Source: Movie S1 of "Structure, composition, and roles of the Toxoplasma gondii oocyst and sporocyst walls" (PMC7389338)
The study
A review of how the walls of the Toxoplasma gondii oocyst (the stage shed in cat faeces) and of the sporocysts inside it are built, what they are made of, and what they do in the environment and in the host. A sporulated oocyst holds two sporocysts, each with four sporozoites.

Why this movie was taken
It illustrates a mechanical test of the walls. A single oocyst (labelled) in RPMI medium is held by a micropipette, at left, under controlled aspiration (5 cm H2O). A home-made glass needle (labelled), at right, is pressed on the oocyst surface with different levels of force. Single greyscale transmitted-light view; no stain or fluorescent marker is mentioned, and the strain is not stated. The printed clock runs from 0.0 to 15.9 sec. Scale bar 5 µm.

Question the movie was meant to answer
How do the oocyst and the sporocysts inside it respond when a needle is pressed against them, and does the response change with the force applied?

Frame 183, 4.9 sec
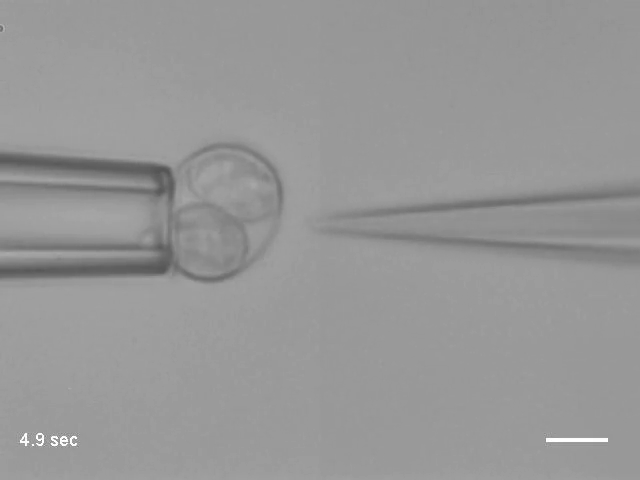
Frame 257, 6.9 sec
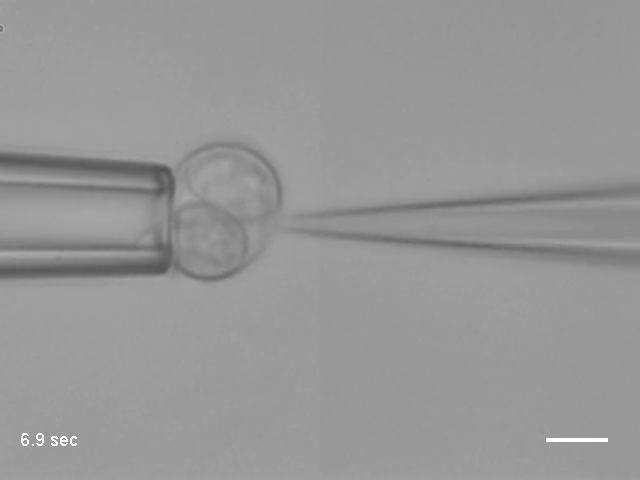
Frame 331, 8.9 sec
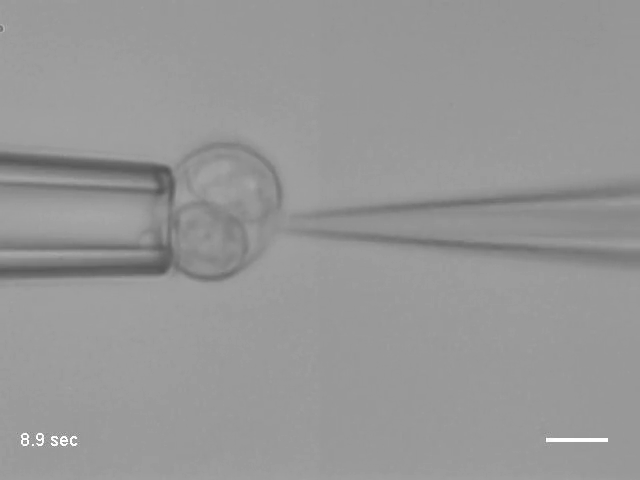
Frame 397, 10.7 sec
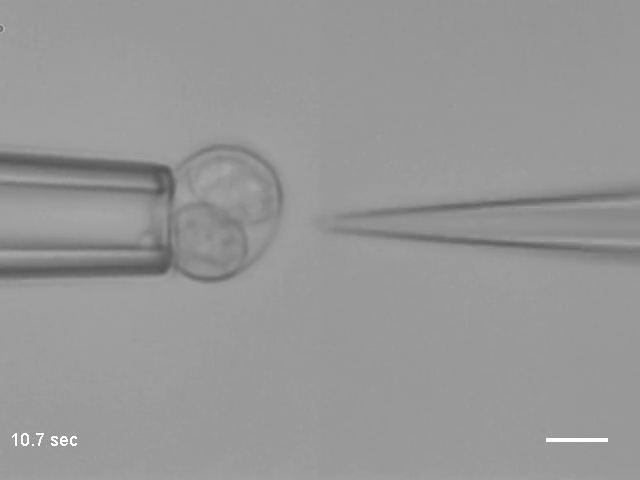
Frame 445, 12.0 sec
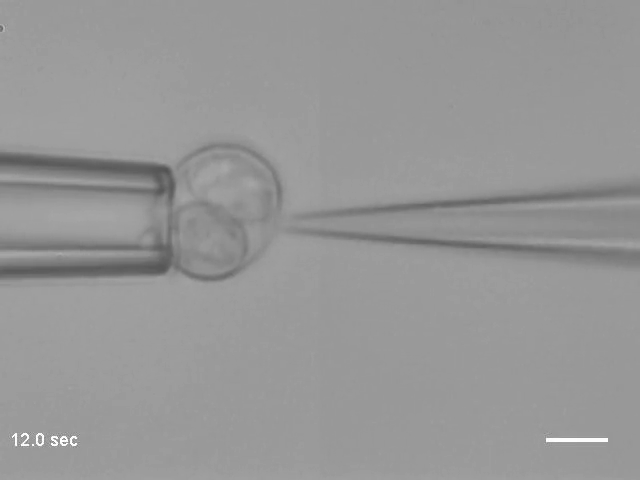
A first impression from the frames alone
The wall stays inverted briefly after the needle leaves, then snaps out in one step, twice. Seen: in two successive pushes the wall keeps a hollow of about 0.8 to 1 µm after the tip has drawn back past the wall's resting position. It then flips to its smooth convex curve within about one distinct frame (near 8.0 and 10.4 sec). Known: thin elastic shells can hold an inverted dimple and snap back, and viscoelasticity or fluid drag can delay the snap. Inference: the oocyst wall may pass through a short-lived, nearly bistable buckled state. That would let it take a local poke without creasing and store energy for full recovery. The repeat at the same site makes a chance event less likely. Adhesion to the tip is a poor explanation because the tip is already outside the wall's resting line.

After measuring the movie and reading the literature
Dented parasite shell recovers just behind the needle
In one Toxoplasma oocyst, in both of the two dents that were released, the shell stayed pushed in by up to about a micrometre for roughly 0.1 to 0.25 seconds as the needle was pulled back and then recovered fully, in several steps the second time and not in one clear snap.

The oocyst wall is a thin, cross-linked shell around fluid and two sporocysts. In Movie S1 a needle dents it near the cleft between the sporocysts and withdraws. The first reader saw the hollow outlast the needle in two pushes and then flip out in one step.

What fails comes first. The single-step flip fits at most one of two events: one recovery crosses 12 px in about 0.08 s, the other moves through 257, 260, 268 and 272 px over about 0.24 s. The needle's height cannot be measured. And the visible tip is not the true tip: at full, motionless indentation it sits 10-15 px outside the dent floor, so its passing the resting line proves little.

The lag itself holds in two of two released dents, in one oocyst. At equal needle position the wall is deeper on release than on loading by 0.8-0.9 µm in the first and by 1.0-1.2 µm in the second, whichever of three loading paths it is compared with; both recover fully. The visible tip gives the same answer. Blurring sharp frames to the contrast seen at release shifts the needle estimate by about 2 px, whereas 7-17 px would be needed to abolish the lag. Dent and needle image blocks update together, so codec freezing is unlikely. An earlier light push made no measurable dent at this site and so tests nothing; it does show that needle advance alone does not set wall position.

The best-supported account is a dimple recovering elastically under damping, from the wall material, fluid flow, or the upper sporocyst squeezed with it (about 60%). That cause is inferred and untested. The deeper dent lagged longer, but two events with uncontrolled hold and speed make this only suggestive. Delayed snap-through of an inverted shell, known in theory for viscoelastic shells, stays possible: one recovery is fast, but frames are too sparse, and loading shows no jump. A needle that swings out of plane while still touching is about as likely; it defocuses at the second release.

The source legend already reports 'snap-back' reminiscent of a table tennis ball. It gives no delay, depth or hysteresis, and neither do the main-text passages read or Figures 6, 7 and S1. The other movies have no needle by their legends; one was opened. The AFM study the source cites could not be read. What is left as new is modest: a measured lag in two dents of one oocyst.

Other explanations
1. Delayed elastic snap-through of an inverted dimple (first reader's reading): about 18%. For: concave dent, push 2's 12 px in about 0.08 s, known physics (PMC9922547), authors' table-tennis analogy. Against: push 3 recovers through intermediate positions; wall recovery speed is like needle speed; no jump on loading, where wall and needle move about 1:1. The needed test, time resolution finer than the snap, cannot be run.
2. Out-of-plane contact: the needle swings in z and an unseen part still presses the wall: about 15%. For: needle contrast falls to 30 at frame 376, the true tip is never seen, and push 1 shows that needle shift alone does not set the wall. Against: loading paths of pushes 2, 3 and 4 agree within about 0.08 µm, and a similarly blurred approach frame (318) has the wall at rest. Cannot be excluded without z data.
3. Blur bias in the needle measure: about 2%. Synthetic blur gives about 2 px against 7-17 px needed.
4. Codec lag of the faint wall: about 5%. Same sign as the effect; 295 looks blended. Against: dent and needle blocks update together, and intermediate positions are seen in push 3.
5. Adhesion to the tip would pull the wall outward; rejected as the cause of the lag.

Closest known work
Nearest opened: PMC7389338 (source) names the snap-back in this very movie; what is left as new is only the measured lag and its duration. PMC9922547 (opened in passages): theory of viscoelastic shells that stay inverted after unloading and snap back after a delay; similar behaviour, but pressure-loaded model shells and no biological wall, fluid or sporocysts. PMC5027544 (opened in passages): same group's pipette method; oocyst did not deform when held; no needle dent in passages read. PMC7248298 (opened in passages): oocyst phagocytosis; no indentation recovery in passages read. Seen in search only: PMC4449541, PMC5013127 (plant-cell indentation). Not read: Dumètre et al. 2013 AFM study, cited by the source; it did not appear in the searches and may show force-curve hysteresis.

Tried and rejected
Apex extrapolation of the needle: too noisy, replaced by edge separation. Regression of visible tip on edge separation: failed (sd 14 px), replaced by synthetic blur. First push 1 loop: wrong wall detections; redone in a check, no dent at this site. Blur bias: rejected. Codec freezing: disfavoured. Two separating wall layers as the source of the double line: not testable in one projection. Searches for oocyst indentation recovery and for other shells and walls gave no closer biological match.

